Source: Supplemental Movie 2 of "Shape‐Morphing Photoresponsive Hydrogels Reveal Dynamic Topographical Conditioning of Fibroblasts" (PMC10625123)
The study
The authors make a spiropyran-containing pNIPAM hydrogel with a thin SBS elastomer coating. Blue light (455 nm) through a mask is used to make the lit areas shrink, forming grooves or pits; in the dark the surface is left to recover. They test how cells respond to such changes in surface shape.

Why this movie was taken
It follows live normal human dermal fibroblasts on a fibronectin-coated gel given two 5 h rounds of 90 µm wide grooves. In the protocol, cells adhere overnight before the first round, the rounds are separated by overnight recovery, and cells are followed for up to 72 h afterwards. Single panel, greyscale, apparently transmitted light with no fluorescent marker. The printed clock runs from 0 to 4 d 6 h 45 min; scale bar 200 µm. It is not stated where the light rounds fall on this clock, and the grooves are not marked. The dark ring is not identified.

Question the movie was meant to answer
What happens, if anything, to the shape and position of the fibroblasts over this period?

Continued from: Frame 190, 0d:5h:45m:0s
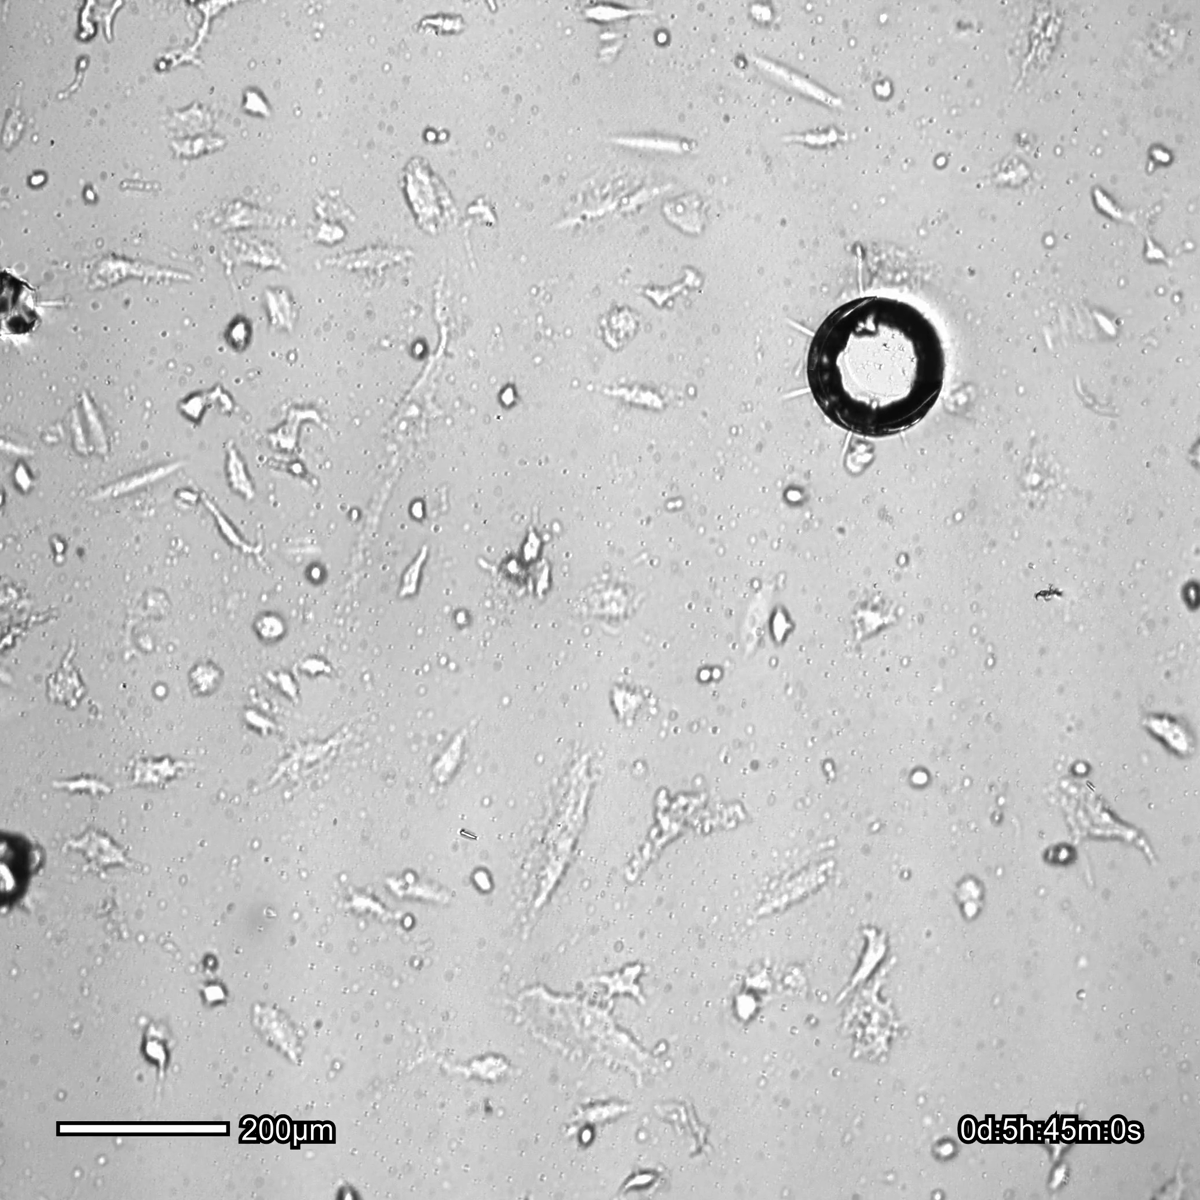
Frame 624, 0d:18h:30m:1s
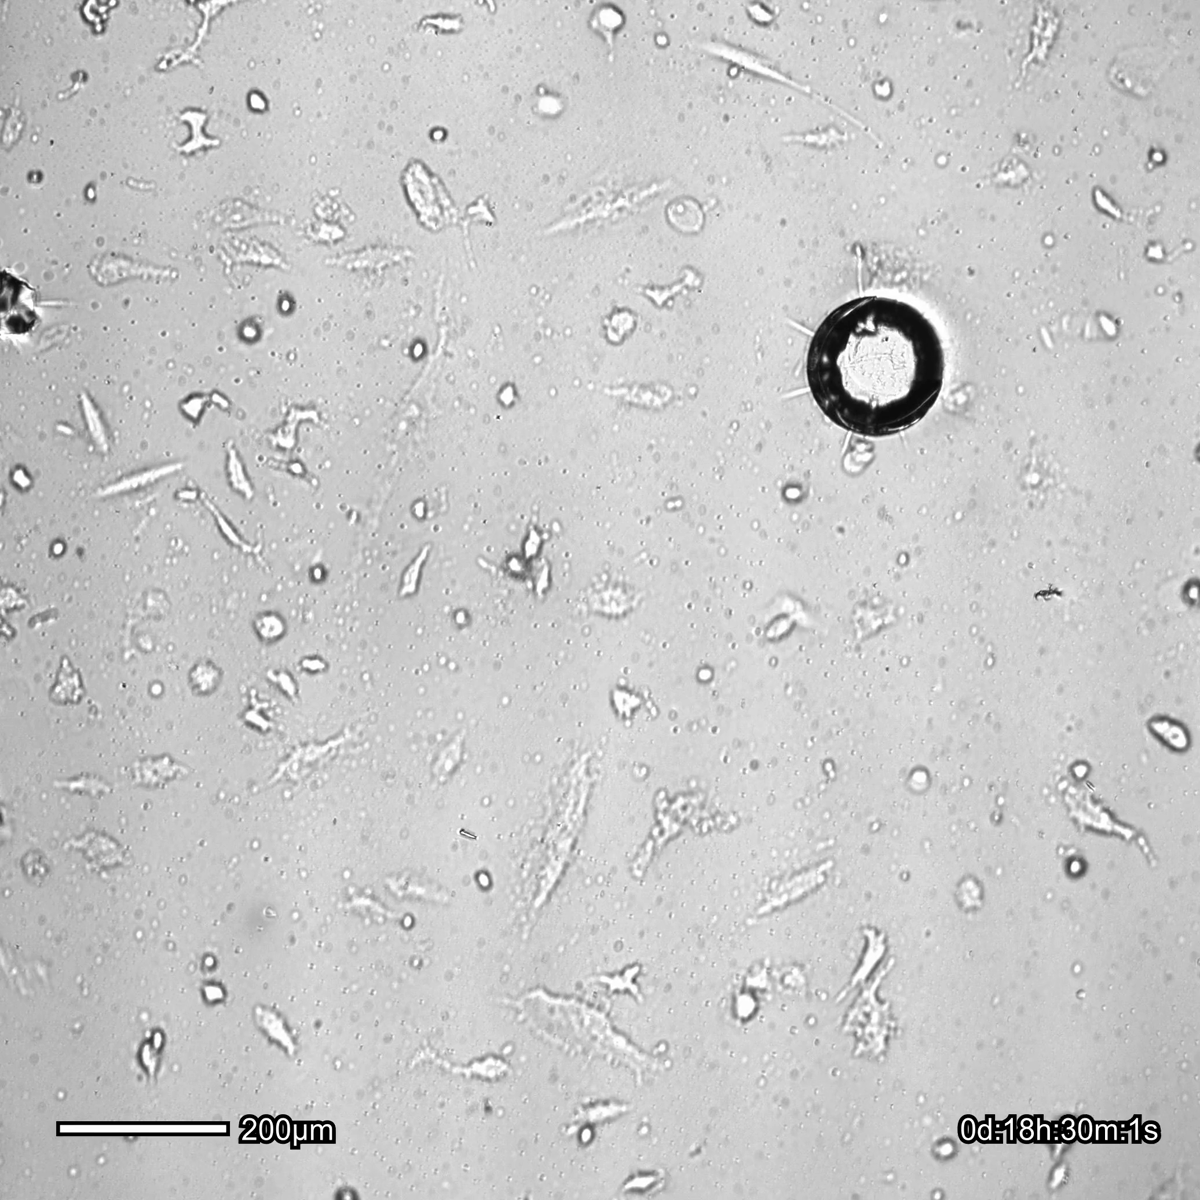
The fibroblasts now separate into a small active minority and a majority that hold nearly the same outlines for almost 13 hours. Such stillness is unusual for live fibroblasts; stable adhesions with little actin turnover, or loss of viability in some granular cells, could explain it.

Among the active cells, the long spindle near the top stretches from about 130 to 240 µm, drawing out a thin tail, probably because its body advances while rear adhesions hold. The smooth spindle below it shifts roughly 100 µm and shortens before rounding between 16 h 30 min and 18 h 30 min, for mitosis or detachment. Right of centre, a pale motile cell wanders away from a still, dark-edged oval neighbour and comes back as a long thin spindle by 16 h 30 min. By 18 h 30 min it has arched against this neighbour and turned it by tens of degrees, so it is pulling on a body that had kept its position and heading until then.

The rounded cell beside the lower-right branched cell is again one dark-rimmed sphere with small bodies beside it, as expected of blebbing and dying rather than of division.

These movements share no axis, giving no sign of groove guidance.

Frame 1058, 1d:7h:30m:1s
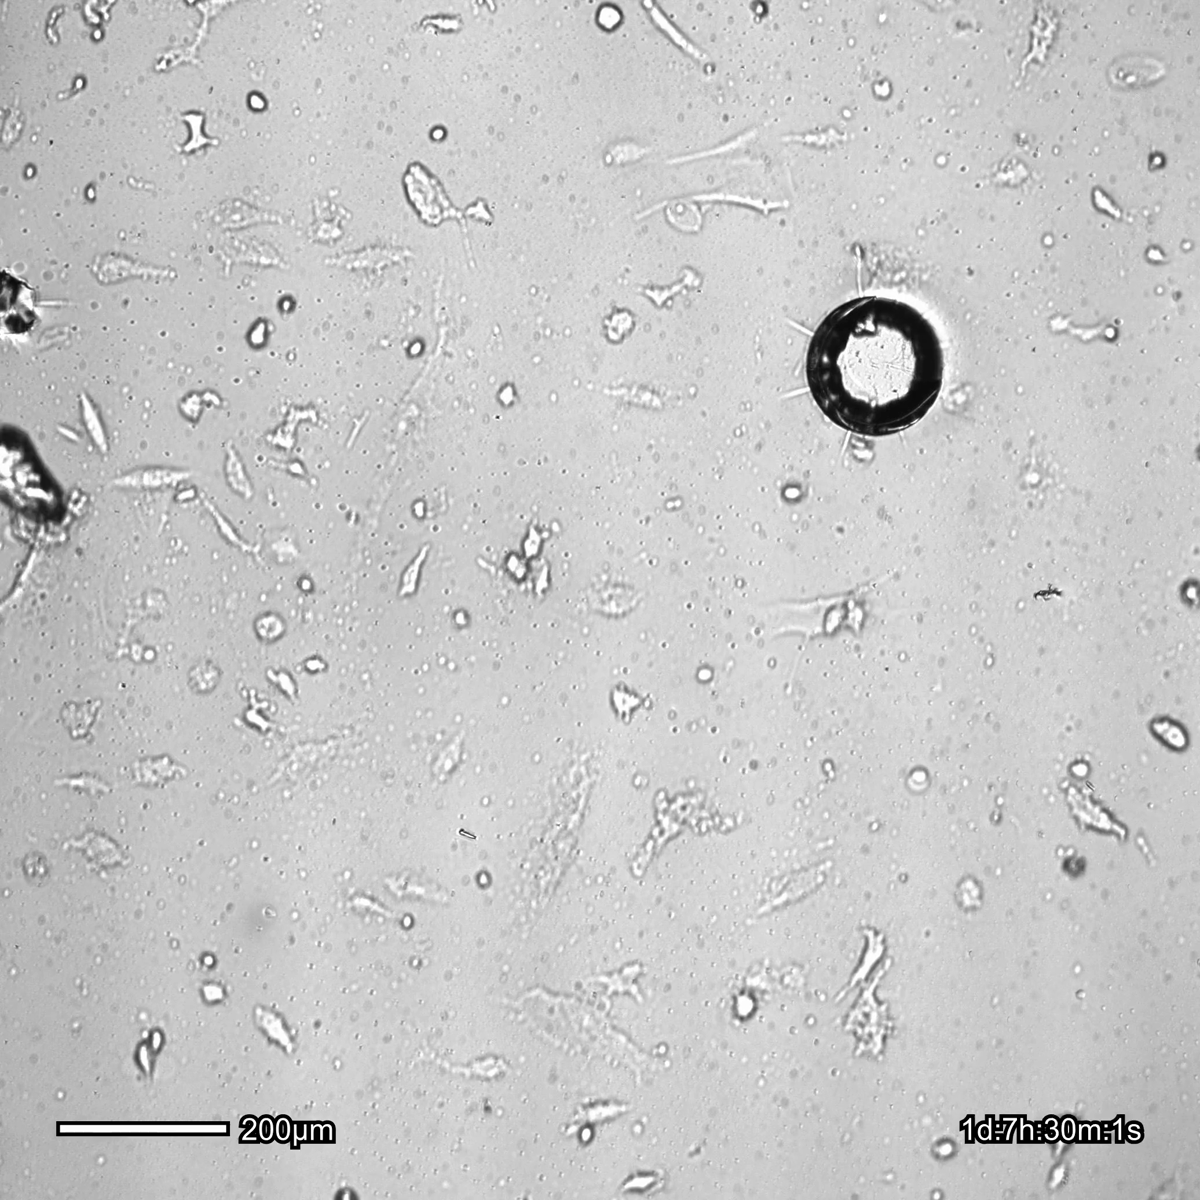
The motile fibroblasts begin to pull fixed neighbours off the film. Right of centre, the arched cell draws its dark-edged oval neighbour to a granular cell by about 20 h 15 min. By 22 h the granular cell has left its place too, although both bodies had kept their sites for some 18 h. With a small round body they then travel as one compact cluster, the oval moving about 170 µm before the cluster doubles back. Traction from the motile cell would explain this if its cargo was weakly attached, and the long, thin processes around the cluster by 1 d 7 h 30 min are probably its own.

The smooth cell that had rounded near the top respreads by 20 h 45 min, so terminal detachment is ruled out; I see no daughter pair. The long spindle above it has reeled in its tail, leaving a short strand behind, which fits late rear release. The granular spindle below thins into two slender strands after 1 d 1 h. A faint membrane links their far ends by 1 d 7 h 30 min and no rounded stage was evident, so they are more likely edges of one cell than daughters.

Left of the central cluster, one smooth spindle turns granular by 23 h without moving. The dark mass arriving at the left edge is unidentified. Paths still share no axis.

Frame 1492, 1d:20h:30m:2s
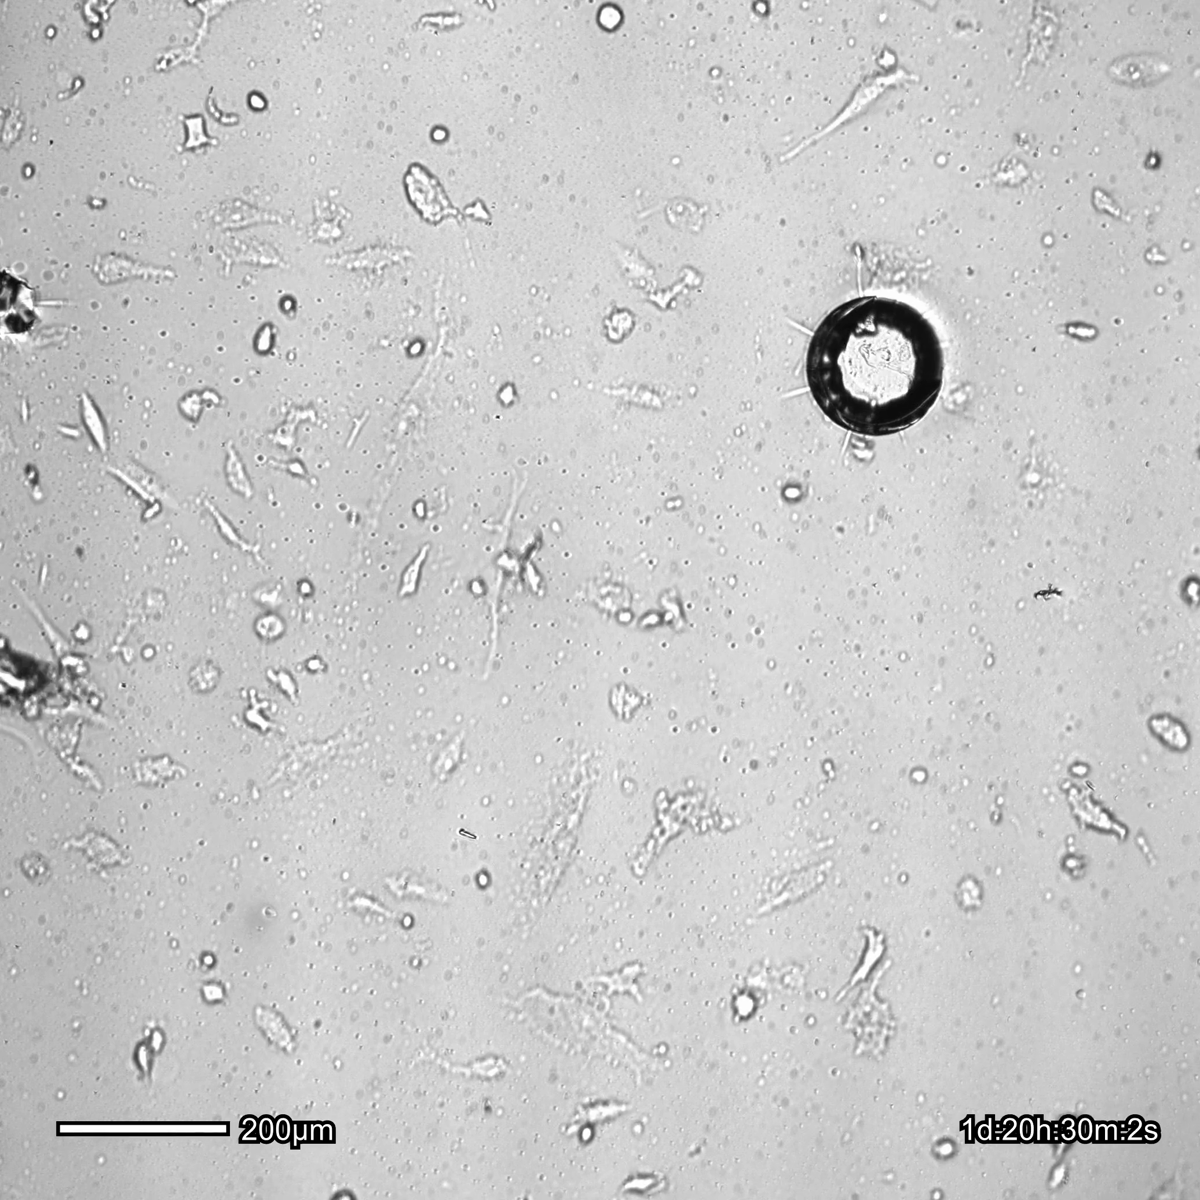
The motile fibroblast right of centre drops the bodies it has been hauling and crawls on alone. It stretches to about 285 µm at 1 d 11 h with the oval and granular bodies still gathered at its middle, then contracts into a compact heap by about 13 h, as if its end adhesions let go. The heap takes in another round body and comes to rest about 200 µm nearer the central cluster. By 15–16 h a smooth wedge leaves it, passes over a granular cell and reaches the cluster by 16 h 45 min; it ends stretched across about 240 µm. The cargo stays where it was left, so it moved only while the cell pulled it.

The dark mass at the left edge slides by more than 200 µm with long processes radiating from it, so it is probably an aggregate hauled by attached cells.

Near the top, the slender strands and the membrane between them draw together into a single 175 µm spindle, as expected if they were parts of one cell. A granular neighbour crawls away at roughly 14 µm per hour until it touches an angular cell that has not moved since the start.

Most other cells stay fixed, and the mobile cells' axes still differ, so guidance remains unsupported.

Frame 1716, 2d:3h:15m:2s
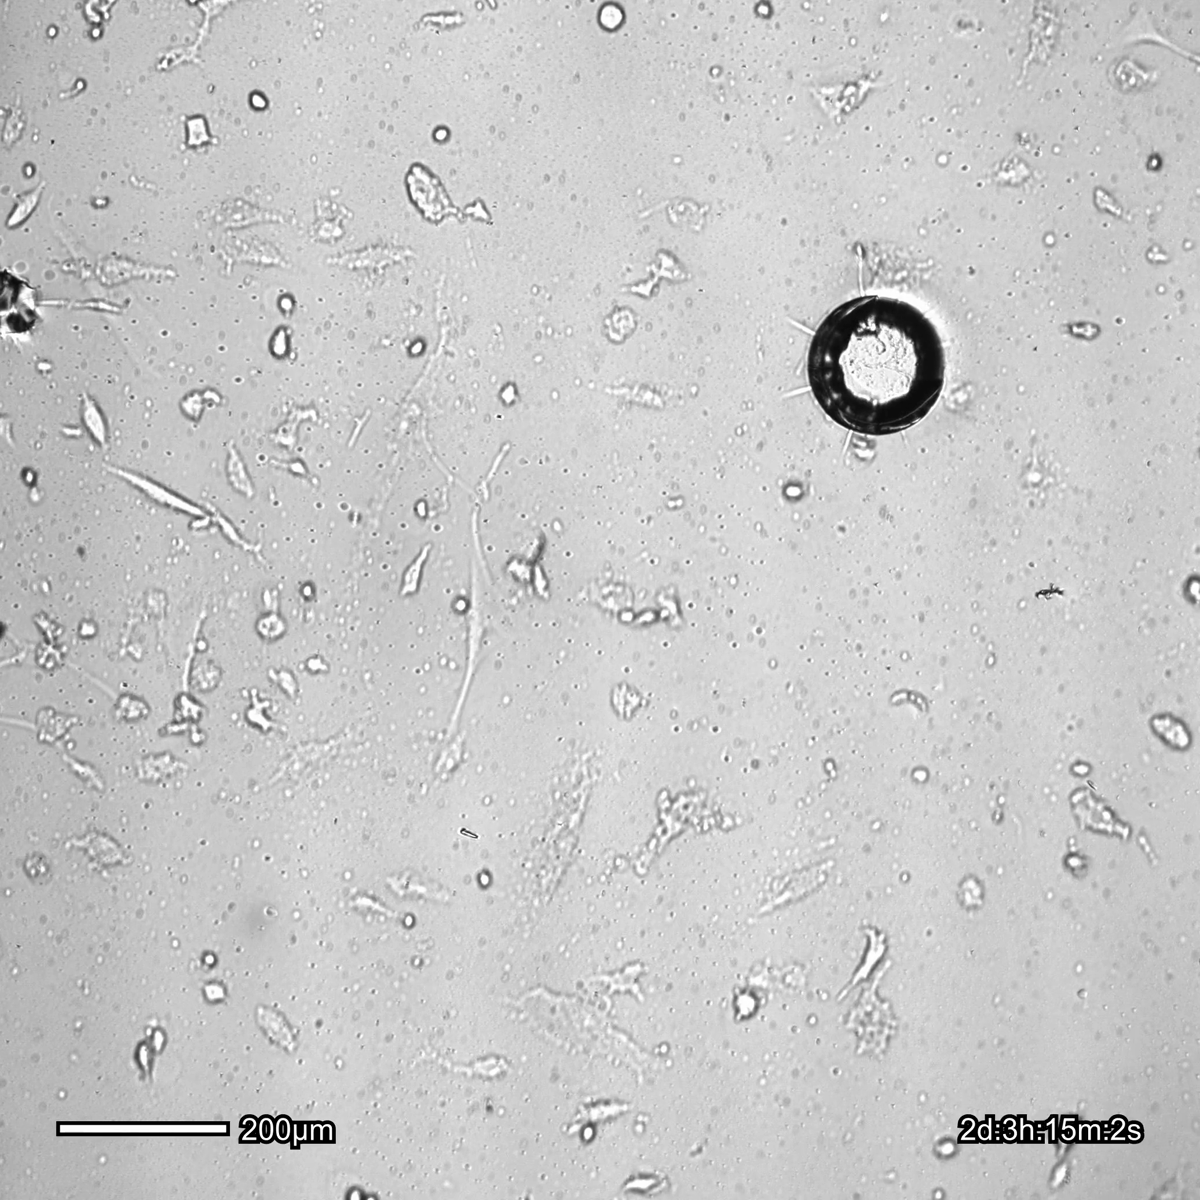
A motile fibroblast spanning the central cluster leaves it and builds a new, longer shape beside it. By 1 d 22 h 45 min the cell has slid left of the dark-edged bodies, and an hour later it is forked at one end with a long process at the other. It then reaches almost 400 µm, probably because opposing protrusions grip and pull while the body stays between them.

In the upper field, the crawler that had just touched the angular cell narrows against it, and from about 2 d 0 h the angular cell, fixed for two days, shifts and turns with it, so the crawler has probably torn it free. Near the top, the 175 µm spindle reels in its tail by 23 h 45 min, then spreads into a granular triangle. The left granular spindle becomes smooth and longer, so a granular look does not reliably mean death.

At the left edge, a clump with a long process separates from the aggregate and moves inward, probably pulled by attached cells. A small crescent crosses about 0.9 mm at up to about 3 µm per minute. It tumbles while keeping its rigid outline, so it is probably drifting rather than crawling.

Most cells remain fixed, with no common axis.

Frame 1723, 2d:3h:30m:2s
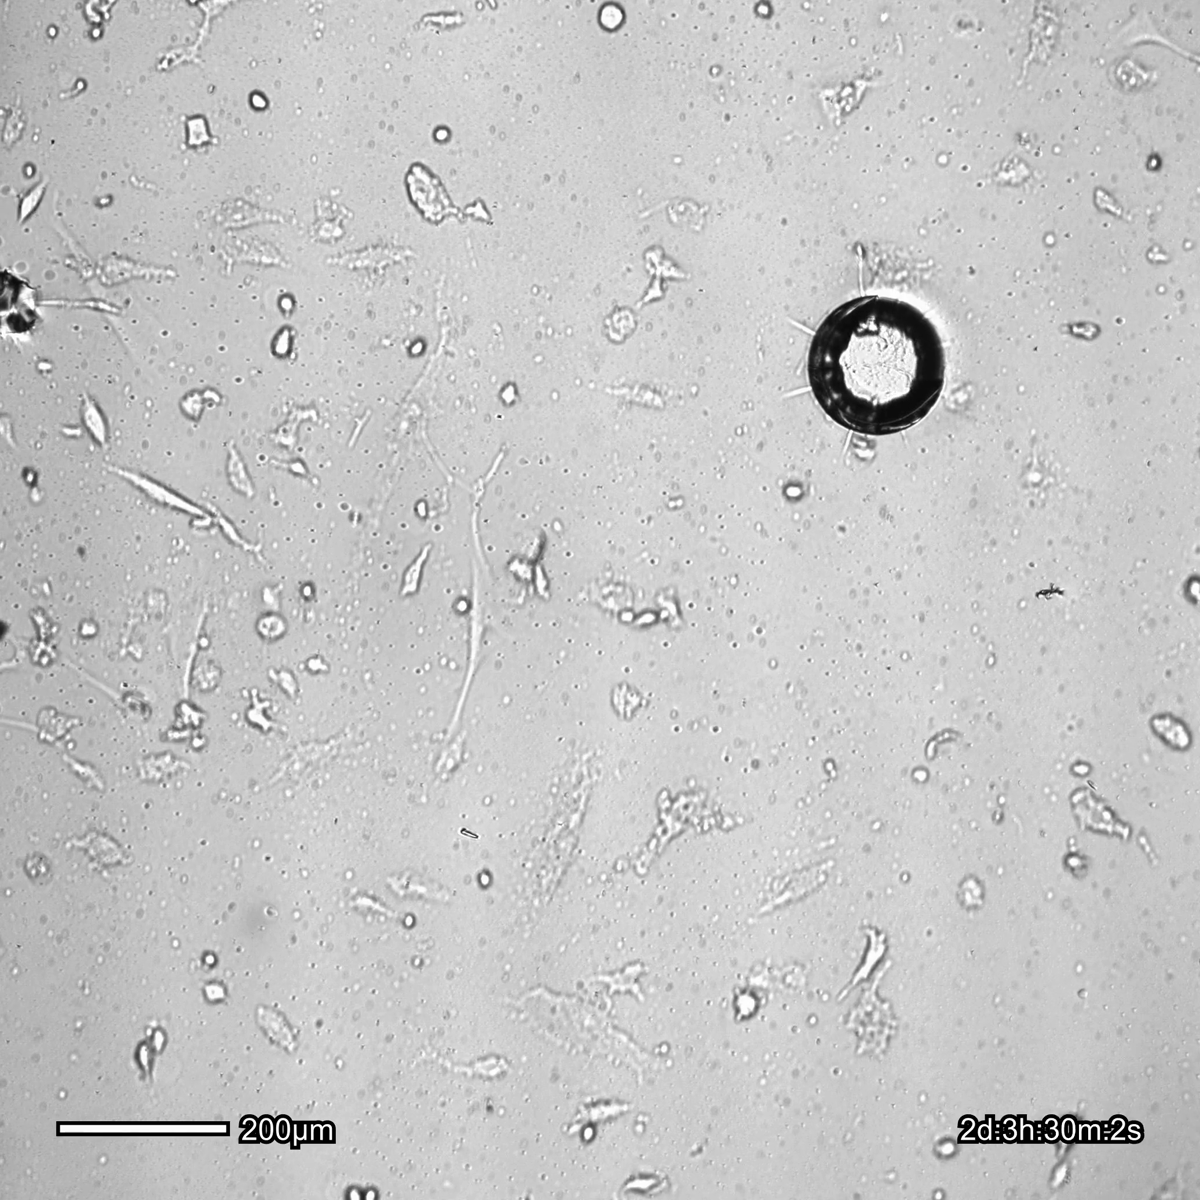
The crawler in the middle of the upper field and the angular cell it has hold of pivot together and appear to meet a rounded granular neighbour. Their lower arm pointed sideways at the last time point. Within 15 min it has swung down by roughly 25 µm, and a thin extension ends at the neighbour's edge. Because the arm comes from the previously fixed angular cell and the whole pair turns, the angular cell is probably being swung round by the crawler's pull after an end adhesion let go, although actin-driven extension along a new heading is possible. Whether the contact adheres or is only overlap cannot be judged yet.

The granular triangle near the top draws in one corner by about 10 µm, probably local release and contraction. The very long fibroblast keeps its span, so its end adhesions still hold against its pull.

The small crescent covers about 60 µm and turns by tens of degrees, with its convex side trailing. That favours drifting over a gliding fragment, which usually leads with its convex edge.

Most other fibroblasts are unchanged, without shared alignment.

